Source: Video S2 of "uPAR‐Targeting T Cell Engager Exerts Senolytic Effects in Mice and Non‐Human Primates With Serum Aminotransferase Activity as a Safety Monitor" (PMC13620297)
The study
The authors built a bispecific T-cell engager, hGFD-CD3. One end is the growth factor-like domain of human uPA, the natural ligand of uPAR, a surface protein reported on senescent cells; the other end is an anti-CD3 fragment that binds T cells. They test it in cultured cells, mice and macaques.

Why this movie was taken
It is part of the in vitro tests. Human fetal lung fibroblasts (HEL1), made senescent by doxycycline-induced p16INK4a overexpression, are co-cultured with human T cells plus 100 nM hGFD-CD3. A companion movie, Video S1, uses a control engager. Green is not explained in the caption; it is probably EGFP, co-expressed with p16 in the fibroblasts. No T-cell label is mentioned. Single panel. Methods: high-content imaging, 10x air lens, maximum projection of 6 planes 2 µm apart, one image per hour for 10 h, T cells to targets 1:1. The file has about 44 distinct frames, so the real interval is unsure. No clock or scale bar is visible.

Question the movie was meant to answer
What happens, if anything, to the senescent fibroblasts over time when T cells and the engager are both present?

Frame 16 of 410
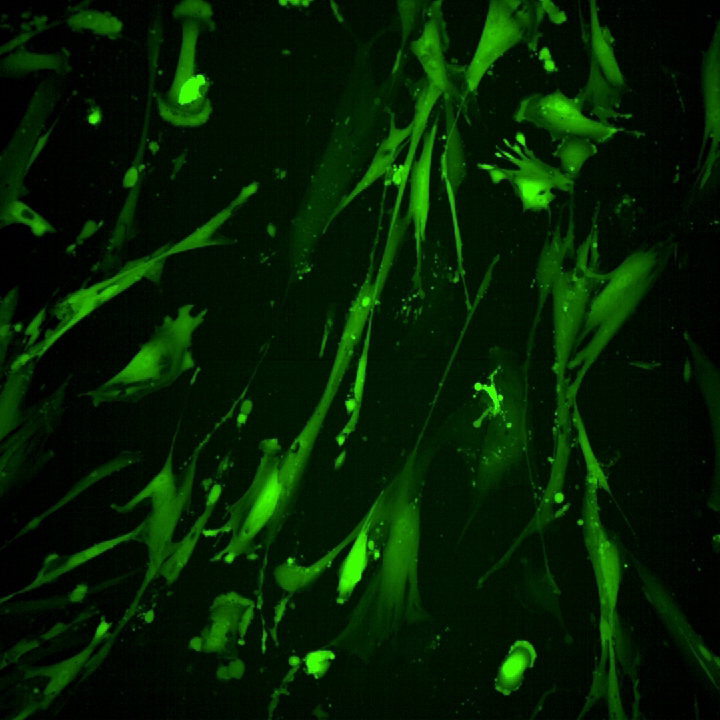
The fibroblasts are still mostly attached and intact: many keep long, tapered bodies and thin processes, with cytoplasm filled by a soluble reporter, probably EGFP co-expressed with p16INK4a. p16 blocks CDK4/6 and holds these cells out of the cell cycle, so lost cells should not be replaced by division. Senescent cells are reported to display uPAR, which normally binds uPA and focuses proteolysis at the cell surface. Here the engager borrows uPA's growth factor-like domain to grip uPAR, while its other arm grips CD3. Bridging the two should trigger a T cell without its receptor recognising a peptide-MHC antigen. Activated cytotoxic T cells typically release perforin and granzymes at the contact. Rounding, blebbing and abrupt loss of reporter would be the expected signs of death.

The T cells appear to be unlabelled, so their contacts and activation must be inferred from the targets. Some fibroblasts are already in trouble: one has contracted into a compact, bright body trailing finger-like retraction processes, another is shrunken and beaded, and reporter-filled fragments lie between cells. This could be early killing, or stress from p16 induction and culture; without an earlier frame or the control, the two cannot be separated.

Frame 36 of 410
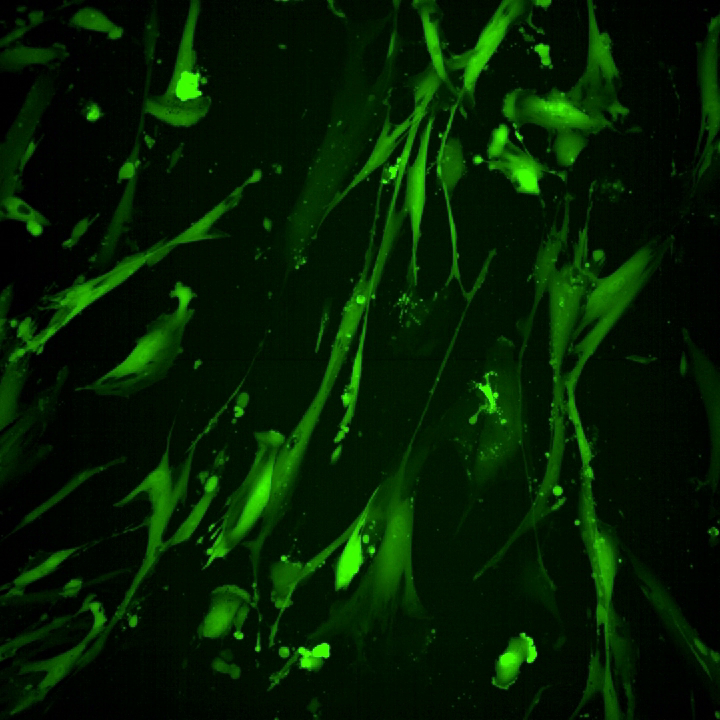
Most fibroblasts are still remodelling rather than dying: they keep their reporter, so their membranes are probably intact, and they continue to crawl. One spindle cell widens a lamella at one end while its opposite end slims and sheds side branches, leaving retraction fibres, as expected when actin pushes the front and myosin pulls in the rear. Its polygonal neighbour narrows one end into a neck tipped by a small lamella. Cell-cycle arrest does not stop movement.

The fingered cell I listed as in trouble has drawn its processes into a thick lobe and stayed bright, so retraction alone was weak evidence of death. Better candidates are the compact oval cell and another contracted cell, which now bear bright, rounded lobes, possibly blebs forced out by cortical contraction. The beaded cell barely changes.

Widespread killing is not yet visible. T cells must first find targets, form synapses and degranulate, and resting ones also need time to build up granzyme and perforin, so a lag is plausible.

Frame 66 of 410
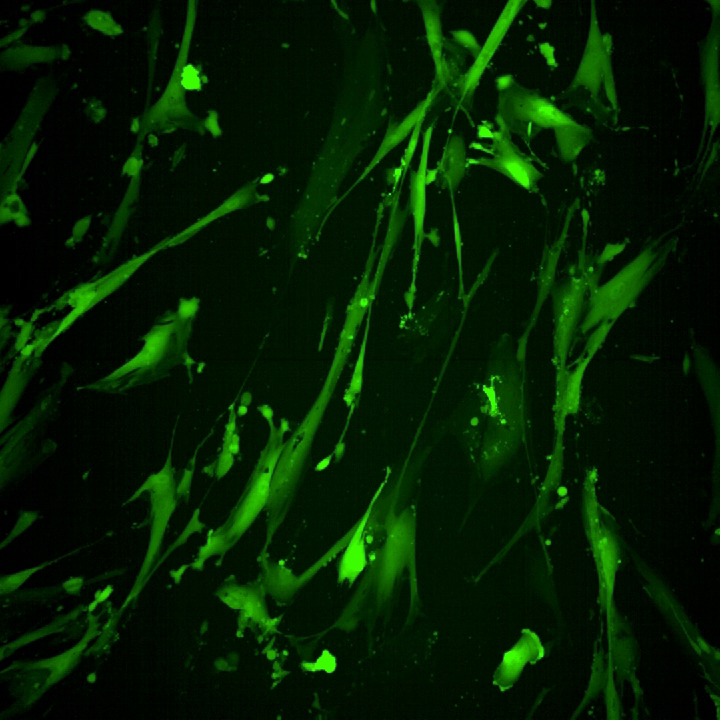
The fibroblasts are losing stable spread shapes, but most still hold their reporter, so this looks like adhesion and cortex remodelling more than membrane rupture. The spindle cell's lower lamella narrows into a ragged, necked tip while its upper one splits into two stubs. The cell below it turns from a smooth oval into a jagged body abutting its neighbour. Near the opposite edge, a long process joining two cell bodies thins, then parts, leaving blunt ends: probably tension pulling out weakened adhesions.

T-cell contact could drive this, since calcium entry through perforin pores can activate contraction, but ordinary migration can do the same, and no T cell is identifiable here.

The compact oval cell's lobes have merged into a broad rim, so I overcalled them as possible blebs; ruffling fits as well. The other contracted cell has condensed further, still bright, and remains the better death candidate.

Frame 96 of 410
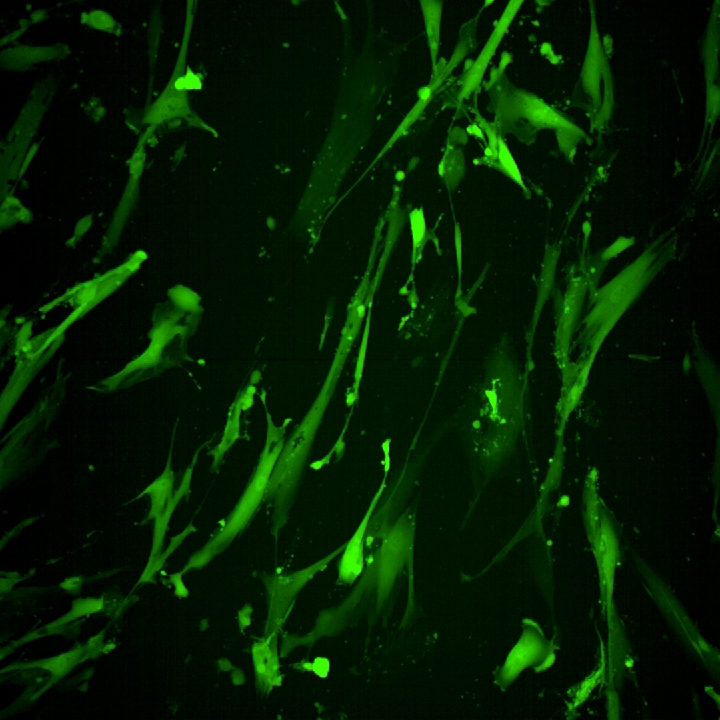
Fibroblast anchorage is now failing in abrupt steps, and one cell collapses outright. The slender cell in the central bundle keeps its long upper process for most of the interval, then loses it within one recorded step and snaps into a short, thick body, still dragging its beaded lower tail. In the same step, the long cell on the left gives up its far tip and recoils. Actomyosin tension in a stretched fibroblast would do this once its end adhesions fail. The slender cell's brighter signal probably means the same cytoplasm packed into a thicker body, so membrane rupture is unlikely there.

Beside the long cell near the lower edge, a faint, triangular spread cell contracts within the first step into a bright, granular, ragged mass, then bristles with thin strands and does not re-spread. Its reporter is concentrated rather than lost, so this resembles apoptotic contraction more than lysis and is the best death candidate so far.

Other cells remain active: the oval cell spreads its rim into a broad, curved lamella, supporting ruffling over blebbing. T-cell attack could explain the detachments, but normal tail retraction could too.

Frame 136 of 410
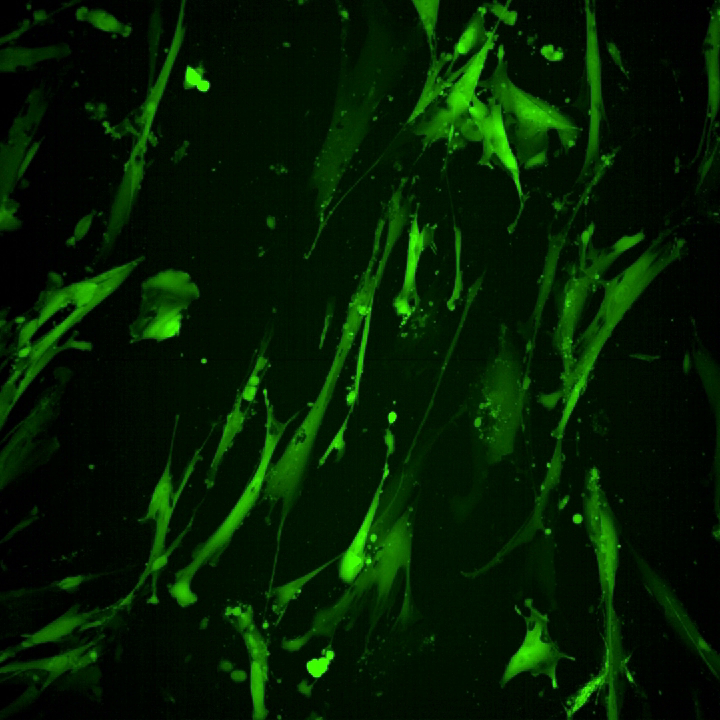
The fibroblasts are mostly letting go and re-attaching, so "anchorage is failing" in my last note was too strong. The slender cell that snapped into a thick body stretches back into a spindle and dims as its cytoplasm thins, which argues that its recoil was not lethal. The oval cell loses its curved lamella and becomes a spiky star. The ragged polygonal cell to the left keeps its tail until the last recorded step, then pulls it in and fans out a broad lamella. This is shape change in living cells, with Rac-type protrusion and Rho-type contraction probably alternating.

The clearest loss is a compact bright body lying over a large, dim, flat cell: it persists, then abruptly disappears, leaving granules. Rupture of a dying cell or detachment of a remnant would both fit; the flat cell beneath remains. The teardrop cell's process thins into beads, but its body keeps its reporter. Engager-driven killing is therefore possible but, without visible T cells, unproven and not widespread.

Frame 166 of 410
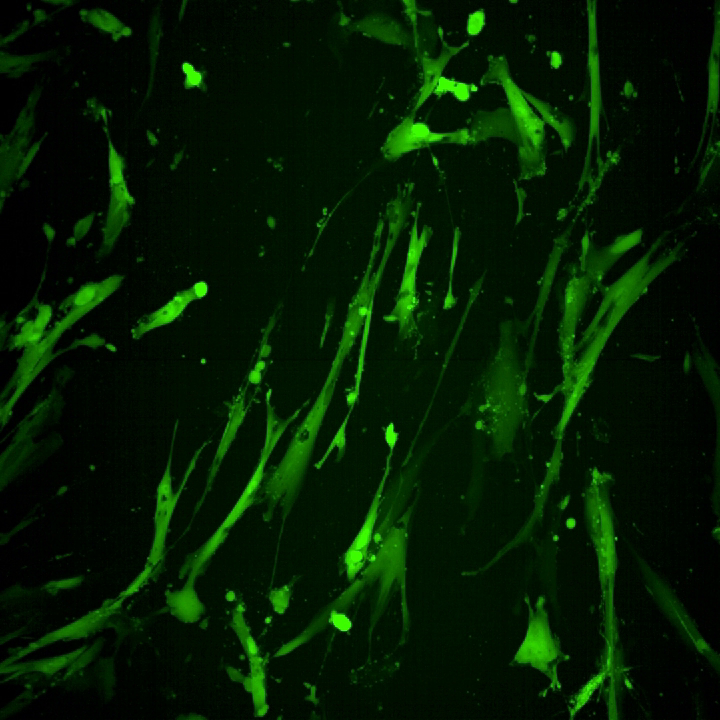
Contraction now outweighs re-spreading in several fibroblasts, and one looks close to death. In the upper cluster, the tailed cell keeps its long process until the last recorded step. It then disappears as a spread cell, leaving a piece of tail behind, while a compact, intensely bright, lobed body, probably the same cell, sits where its upper body was. Granzyme-activated caspases can cleave ROCK1, driving this kind of contraction and blebbing while the membrane still holds the reporter. The slender cell recovered from a similar recoil, so failure to re-spread would be the better test.

Elsewhere, the broad lamella on the ragged left-hand cell collapses into a rod with a round bright end, and the large flat cell near the top abruptly withdraws its long tail. Neither has lost its reporter, so migration remains possible. Many long spindle cells barely change. That unevenness would fit T cells striking individual targets, but no T cell is identifiable.

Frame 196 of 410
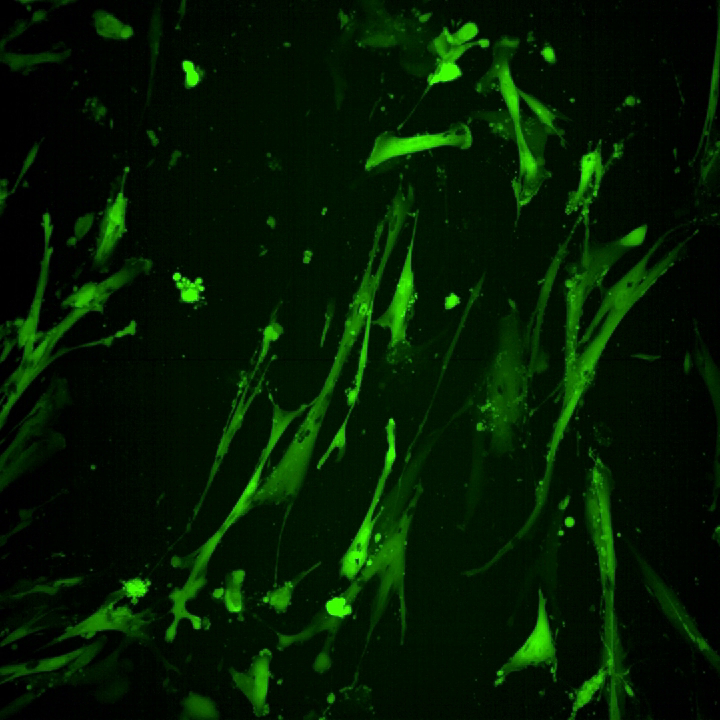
Several fibroblasts now break down in a way that looks like apoptosis, the best evidence of killing so far. The ragged left-hand cell, whose collapse into a rod I thought could be migration, stays a rod until the last recorded step, then becomes a cluster of bright, round blebs. In that same step the two-pronged cell at lower left vanishes as a spread cell, and a compact, knobbly body appears nearby, probably its remains. A small spindle below the upper cluster balled up earlier and has not re-spread.

The blebs keep their reporter, so their membranes are probably still sealed. That favours caspase-driven dismantling, which granzyme B can start directly or through Bid, over immediate lysis by perforin.

Recoil alone still does not mean death: the long cell at upper right snaps into a bright ball, then partly elongates again. Many neighbours remain spread. Scattered deaths fit individual T-cell hits, but culture stress remains possible without visible T cells or the control.

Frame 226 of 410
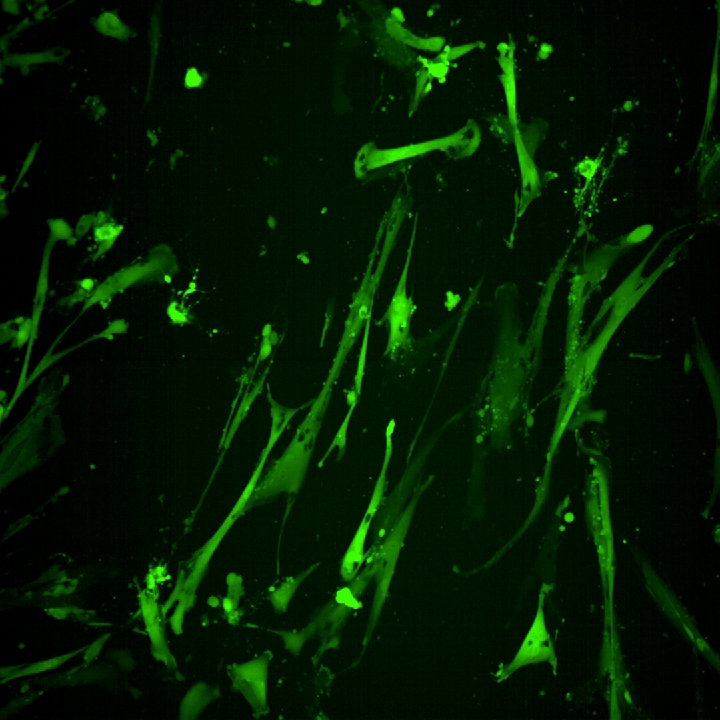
Apoptosis-like breakdown now holds in cells that had the chance to recover, which strengthens the case for killing. The blebbed left-hand cell never re-spreads: its blebs give way to beaded strands around a bright core, as when dying cells break into reporter-filled fragments. The upper-right cell, probably the one I used to show that recoil is survivable, balls up again in the first recorded step, then sheds beads around a bright core, so its recovery was brief. A spindle at the left edge holds its shape until the last step, then contracts into a compact mass.

One earlier corpse now goes further: the granular mass near the lower edge swells into dim, round blebs in the first step and is almost gone in the next. A long-sealed remnant that swells and leaks in this way fits secondary necrosis, although a loosened remnant washing off could share the last step.

Other fibroblasts stay healthy: the broad cell below the upper cluster spreads lamellae at both ends, and the central bundle barely changes.

Round, reporter-free spots sit in several spread cells and sharpen in the triangular one. Unlabelled T cells pressing into the cytoplasm could make them, but so could vacuoles, so T-cell contact remains a guess.

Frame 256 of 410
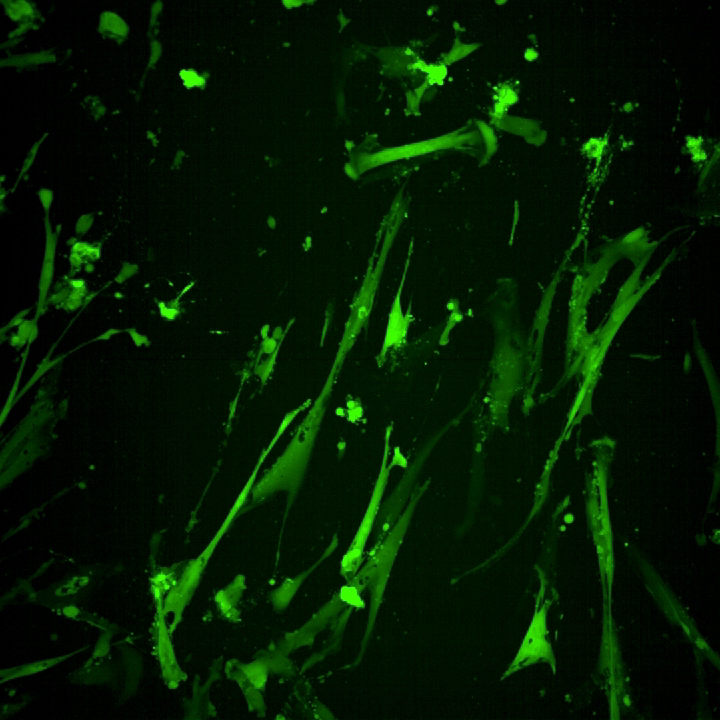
Killing-like collapse is spreading, with at least four more fibroblasts converting from spread cells to compact, reporter-filled remnants. Right of the cell with lamellae at both ends, a long spindle collapses within the first step into a blebbed mass, leaves a strip of tail, and never re-spreads; the dim flat cell it crossed survives. In the last step, a slender spindle lying along the central bundle becomes a cluster of blebs. Its neighbour, the slender cell that recoiled and recovered earlier, stays spread with one long process. A right-edge spindle and the broad left-hand cell also contract into knobbly masses.

Blebs that keep their reporter again favour caspase-driven dismantling while membranes stay sealed, but blebbing is not always final: the small spindle that balled up earlier now pushes a stalk with a flat foot out from among its blebs. Other cells meanwhile widen lamellae, so damage looks cell by cell, as expected if individual T cells deliver granzymes at contacts rather than the whole culture being poisoned. Uneven stress could still do this.

The reporter-free spots in the triangular cell first multiply, then thin out, and most shift between steps, so they are transient; T cells crawling over it or short-lived vacuoles would both fit.

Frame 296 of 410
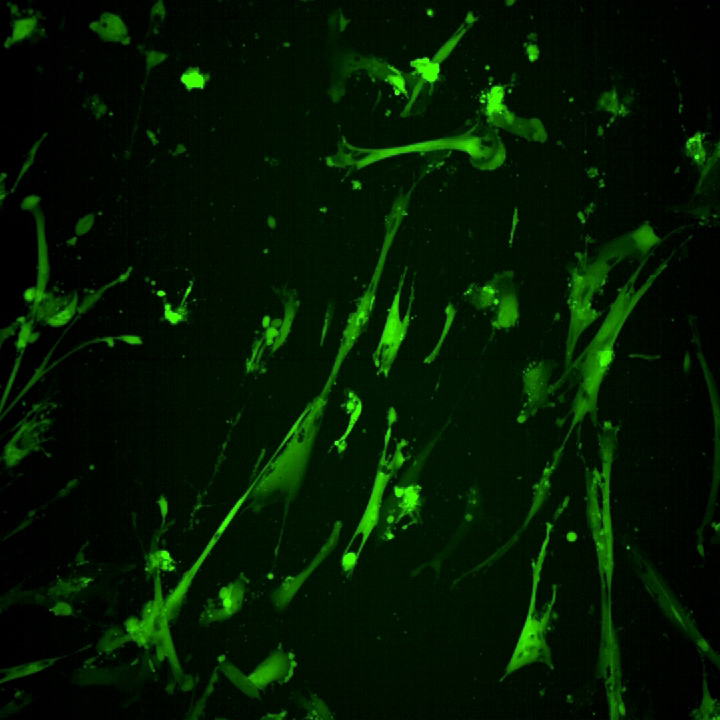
The attrition continues, and spread fibroblasts still collapse one at a time, mostly without losing their reporter. The large, dim branched cell below the central bundle is spread for the first step, then gone in the next. A compact bright mass appears beside the neighbouring spindle, perhaps the contracted cell or the bright lump that had been lying on it, carried along by the recoil; it becomes knobbly and beaded. The flat dim cell right of centre shortens, then balls into a lobed body in the last step, and its beaded neighbour shrinks to a granular patch. The broad left-edge cell contracts to a spiky body with retraction fibres.

Two collapsed cells partly re-elongate. The slender spindle that blebbed along the bundle becomes a curved, beaded body, and the small spindle that balled up long before loses its blebs and becomes a smooth rod. The rod looks more like true recovery; the curved body could be attempted recovery or dying-cell remodelling. The slender cell that recoiled early stays spread and now carries two prongs.

The double-lamella cell and central bundle stay spread, so susceptibility or T-cell encounter is uneven. Most compact remnants persist, which favours sealed apoptotic bodies over lysis, but the upper-right one dims, as if starting to leak. The engager remains the probable cause, but T-cell contact is still unseen.

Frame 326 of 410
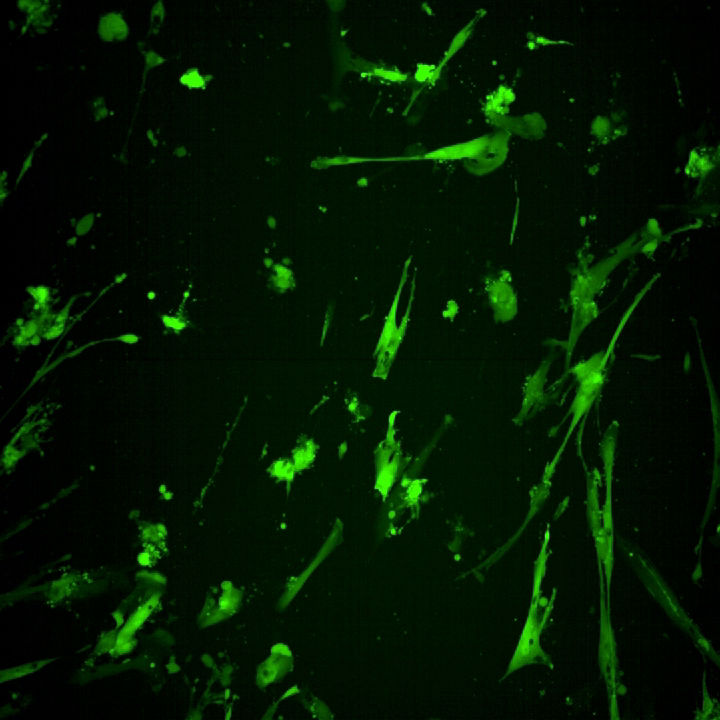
The central bundle, which I used as a sign of resistance, is now dismantled cell by cell, so its survival was only a delay. Its lower spindle withdraws in the first step, probably into the lower-left cluster. In the next the upper spindle recoils, leaving a granular mass against the broad flat cell. That cell stays spread until the last step, then collapses into a two-lobed, blebbed body. A T cell killing serially along the bundle could give this order, but so could neighbours losing shared anchorage.

The curved slender spindle breaks into round blebs and then a small granular remnant, and the small central rod balls up a second time, so neither re-elongation lasted. Damage that outlives a partial recovery would do this, as would a second T-cell hit. The granular patch beside the right-hand spindles instead re-spreads into a dim spindle with a lamella. The long left-edge spindle becomes a bleb cluster, and the bright spindle beside the dim flat cell lets go of its lower end and shortens. Most remnants keep their reporter, again favouring caspase-driven dismantling over prompt lysis.

The double-lamella cell pulls one fan into a thin tail yet stays spread, as do the triangular cell and right-hand spindles. Losses now clearly outpace re-spreading, as expected if engaged T cells have become effective killers, though they remain unseen.

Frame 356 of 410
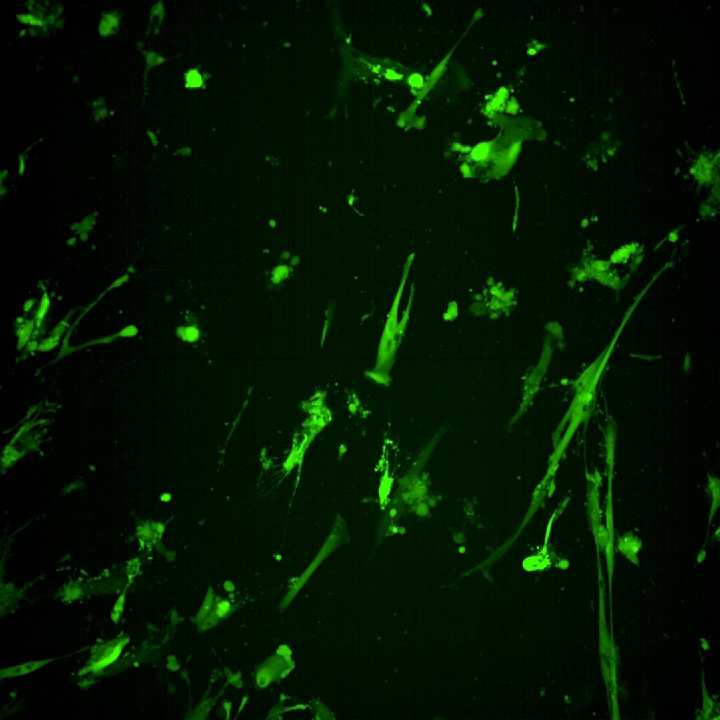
Killing-like collapse now reaches the fibroblasts I listed as holdouts: the triangular cell becomes a blebbed ball within the first step, and the double-lamella cell thins its tail, then folds into a lobed body in the last. Their survival looks like delay rather than resistance. The bright spindle beside the dim flat cell also contracts into a compact ball in the first step. On the right, the branched cell, the edge spindle and the outermost dim spindle go at different times, as expected if T cells reach targets one by one.

Shape change continues after collapse. The balled bright spindle draws out beaded strands that resemble the beads-on-a-string protrusions described in apoptotic monocytes (PMC4490561). The triangular cell's remnant puts out a stalk, and the two-lobed cell flattens into a granular body with straight retraction fibres. The lower-left mass of the former bundle stretches into a frayed body, so partial re-attachment is possible.

The mass on the dim flat cell spreads into larger, dimmer blebs, probably swelling and beginning to leak, as in secondary necrosis. The long right-hand spindles persist, and the slender cell that recoiled early, now two-pronged, spreads its foot. T cells remain unseen.

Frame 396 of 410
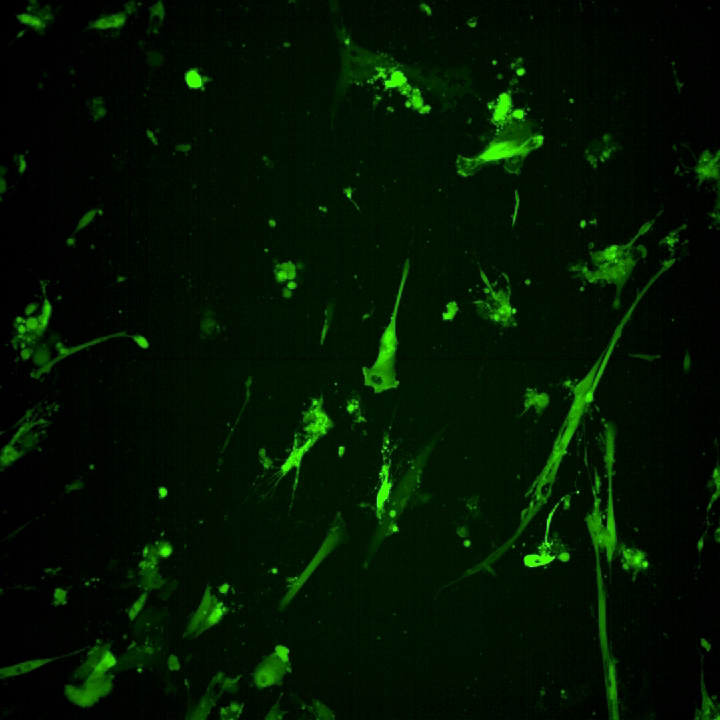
More collapsed fibroblasts now lose their reporter, so death is probably advancing from sealed blebs to membrane leakage, while a few others recover. The compact body left of centre fades within the first step to a dim, granular patch, and a small tailed cell at upper left later leaves only a faint round ghost. T cells do not clear corpses like macrophages, so secondary necrosis is plausible. The swollen blebs on the dim flat cell also vanish, through rupture or detachment; the flat cell remains.

New losses continue: the upper spindle collapses in the first step and then beads. One step later, so does the dim spindle that had re-spread from a granular patch beside the long right-hand cells.

I called the double-lamella cell's collapse too early: it rebuilds ruffled lamellae at both ends, so it is probably alive. The branched cell's mass also extends processes. The two-pronged cell, the one that recoiled and recovered early on, draws in one prong and opens a reporter-free hole in its foot, perhaps a vacuole or T-cell contact. Killing is extensive but incomplete, and T cells remain unseen.

